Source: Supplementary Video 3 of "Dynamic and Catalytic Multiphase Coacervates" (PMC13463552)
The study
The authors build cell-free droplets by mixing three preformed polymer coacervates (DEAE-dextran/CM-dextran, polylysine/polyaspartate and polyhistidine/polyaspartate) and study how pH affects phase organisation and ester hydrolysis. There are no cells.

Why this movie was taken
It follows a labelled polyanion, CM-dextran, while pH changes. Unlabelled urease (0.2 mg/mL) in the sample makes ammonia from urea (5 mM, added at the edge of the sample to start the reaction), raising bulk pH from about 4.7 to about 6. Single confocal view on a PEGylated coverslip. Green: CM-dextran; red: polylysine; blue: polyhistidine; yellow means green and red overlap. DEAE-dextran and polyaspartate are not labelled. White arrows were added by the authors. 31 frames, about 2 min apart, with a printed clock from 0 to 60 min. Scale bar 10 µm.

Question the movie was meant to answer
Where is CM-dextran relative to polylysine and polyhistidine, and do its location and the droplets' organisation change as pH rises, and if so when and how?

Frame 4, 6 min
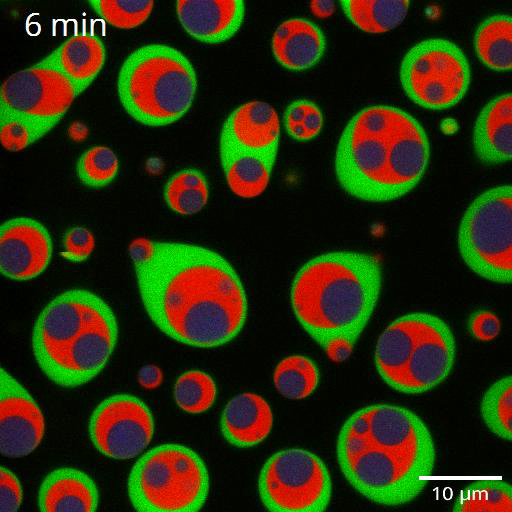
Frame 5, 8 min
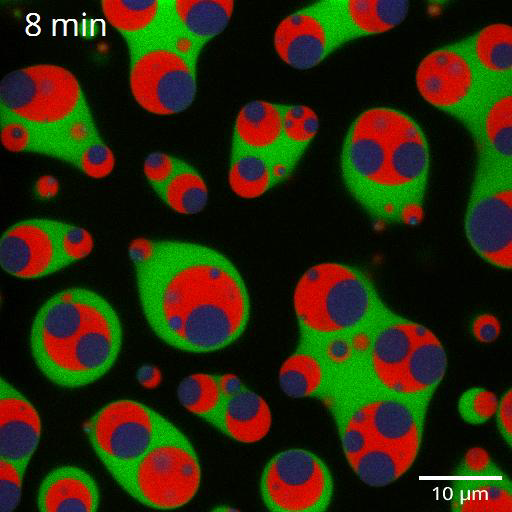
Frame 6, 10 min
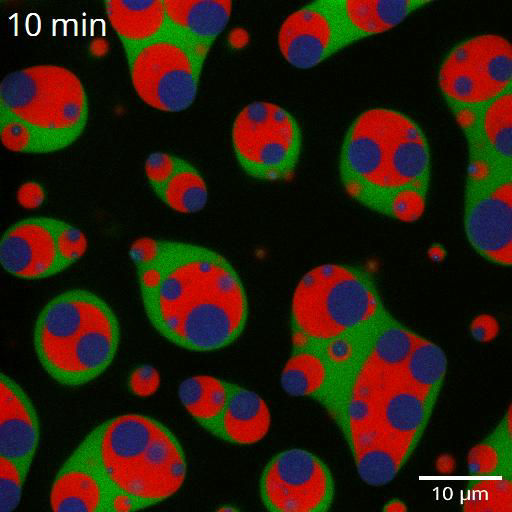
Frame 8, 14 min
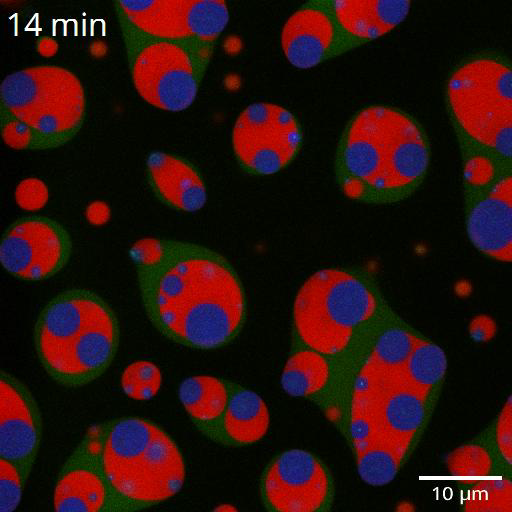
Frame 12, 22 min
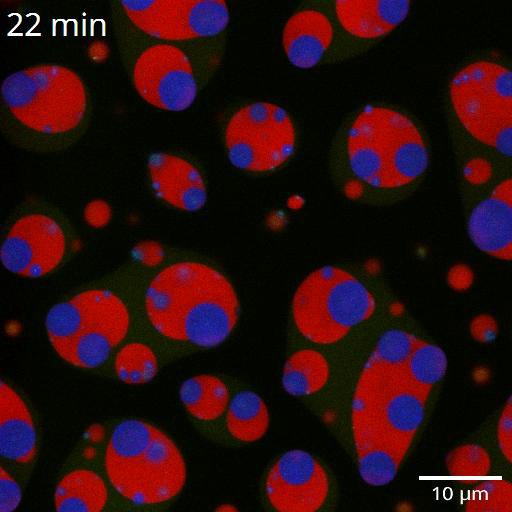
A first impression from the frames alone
The outer liquid keeps its territory while its CM-dextran signal collapses about ninefold, then partly recovers. Seen: the CM-dextran layer is brightest around 6 min and falls about ninefold by 32 min. It still keeps sharp borders, wets and fuses. Its signal then rises about 1.5-fold by 60 min as its area grows. Bleaching alone cannot produce the recovery. Inference: the phase may keep its identity while its polymer content turns over, with CM-dextran diluted by or exchanged for unlabelled DEAE-dextran or polyaspartate, and later regained. A liquid that persists while most of its marker signal leaves is not explained by the background. A pH-dependent dye, swelling or out-of-plane redistribution remains possible.

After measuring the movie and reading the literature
Outer liquid stays while its labelled polymer fades
As pH rises, the outer liquid of these droplets stays in place while the signal from one of its labelled polymers drops about tenfold and later climbs back a little, which the authors note in a movie legend without measuring or explaining it.

The tests that would settle the cause cannot be run here: CM-dextran in the supernatant, the dye alone against pH, all components labelled at once, and z-stacks. One check came out against a broader claim, given below.

As pH rises, a liquid rich in the polyanion CM-dextran forms around the polylysine and polyhistidine parts. The first reader saw that this liquid stays while its CM-dextran signal collapses. That is correct. Outer green drops from 187 at 6 min to 17.5 at 32 min, then returns to 26 at 60 min, over a dilute level near 6. In 6 of 6 fixed patches it falls 9 to 14-fold from 10 min and recovers 1.5 to 2.7-fold. These patches share one field. The edges soften as the liquid spreads.

Simple artefacts fit poorly. Area is nearly the same at 6 and 22 min. Bleaching would not remove 40% per frame in the middle, little later, and then reverse. The dye is Alexa Fluor 488, known to be stable over this pH range. Red polylysine signal in the same liquid about triples above dilute while green falls, and is flat with distance from droplets, so loss of focus or thickness is unlikely.

The collapse repeats with CM-dextran in the red channel. In Video 4, 24 of 24 pools fall close to the dilute level by 18 min, and all are slightly above it at 58 min. There, however, the pools are invisible at the low point, so they may have dissolved and re-formed. The polylysine rise does not repeat: in Video 1 outer red falls from 28 to 6. Outer DEAE-dextran in that movie stays bright, though in a different sample with a pH-sensitive dye.

I read this as a real fall in CM-dextran concentration, by release or swelling. The cause is untested: polyhistidine losing charge would leave surplus polyanion and free the weakly held CM-dextran. Replacement by DEAE-dextran or polyaspartate, as the reader proposed, is not shown.

The paper already mentions the event. The movie legend says the green phase decreases in brightness, and the Video 4 legend says phases disappear and reappear as a dilute mixture. Supplementary Fig. 24b shows a lower profile at 60 min. Supplementary Fig. 19 scales each pH separately and so hides the loss. The nearest outside result is pH-controlled displacement of a polyanion from a DEAE-dextran coacervate by a fatty acid (PMC12716314). What is left is the size, the dip and return in this movie, and a polylysine rise seen once.

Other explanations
1. Photobleaching as sole cause, under 5%. Loss per frame is about 15% at 6-8 min, about 40% at 10-14 min, a few % at 22-32 min, then reversed. In Video 4 CM-dextran red is steady for six frames (137-150), about 105 at 12-14 min, then 30 and 8.8 at 16 and 18 min. A bleaching share is possible: polylysine droplets fall 201 to 127.
2. pH-dependent dye or quenching, about 10%. Alexa Fluor 488 is known to be pH-stable here and the second label also collapses, but quenching inside the phase is untested and the authors say phase-dependent intensity cannot be excluded.
3. Swelling into a more watery liquid, about 20%, counted within the true fall in concentration. For: later spread and soft edges. Against: in-plane area flat during the fall; red rises in the main movie. Vertical swelling is untested.
4. Thinning, sinking or focus drift, about 10%. Against: red rises while green falls, flat with distance. No z-stack exists. For the recovery: red does not rise with green (19.4 to 17.0), so thickening is unlikely.
5. Display rescaling, under 3%: dilute and pHis-core green (35 to 28) barely change.
6. Uptake by pHis cores: their green does not rise (35 at 8 min, 28 at 32 min).
7. In Video 4, full dissolution and re-formation of the outer phase instead of loss of marker: not excluded; the legend says the phases 'disappear and reappear'.

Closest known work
Nearest: PMC13463552 (source, opened) reports the dimming in its legends. Left as new: the size and time course in this movie, the recovery here, and the red rise (one movie).
PMC12716314 (opened in passages): linolenic acid displaces polyacrylic acid from a DEAE-dextran coacervate that persists, with pH setting the extent, measured by NMR of the supernatant. Same: a DEAE-dextran phase that outlives loss of its polyanion under pH control. Differs: a displacer is added; no dip and return.
PMC8179374 (opened in passages): enzyme-driven pH change forms and dissolves glucose oxidase/DEAE-dextran droplets near charge balance. Differs: the phase itself comes and goes.
PMC9828839 (opened in passages): fuel-driven phase changes with two polyanions. No marker loss in a persisting phase in the passages read.
PMC12462745 (abstract only): pH-triggered charge reversal and multiphase order.

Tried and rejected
General polylysine gain: rejected after Video 1 showed outer red falling 28.4 to 6.0. Droplet glare as the cause of red in the main movie: rejected, red is flat with distance. Bleed-through: rejected. In-plane spreading as the cause of dimming: rejected. pHis uptake: no rise. CM-dextran appearing in the dilute liquid: no rise seen, low sensitivity. Segmentation at 0-4 min was unreliable, so measurements start at 6 min. Video 4 frame 31 is blank and unused. Weakest Video 4 recovery: pool 13, 1.3 above dilute at 58 min. Searches in checks found no closer match.

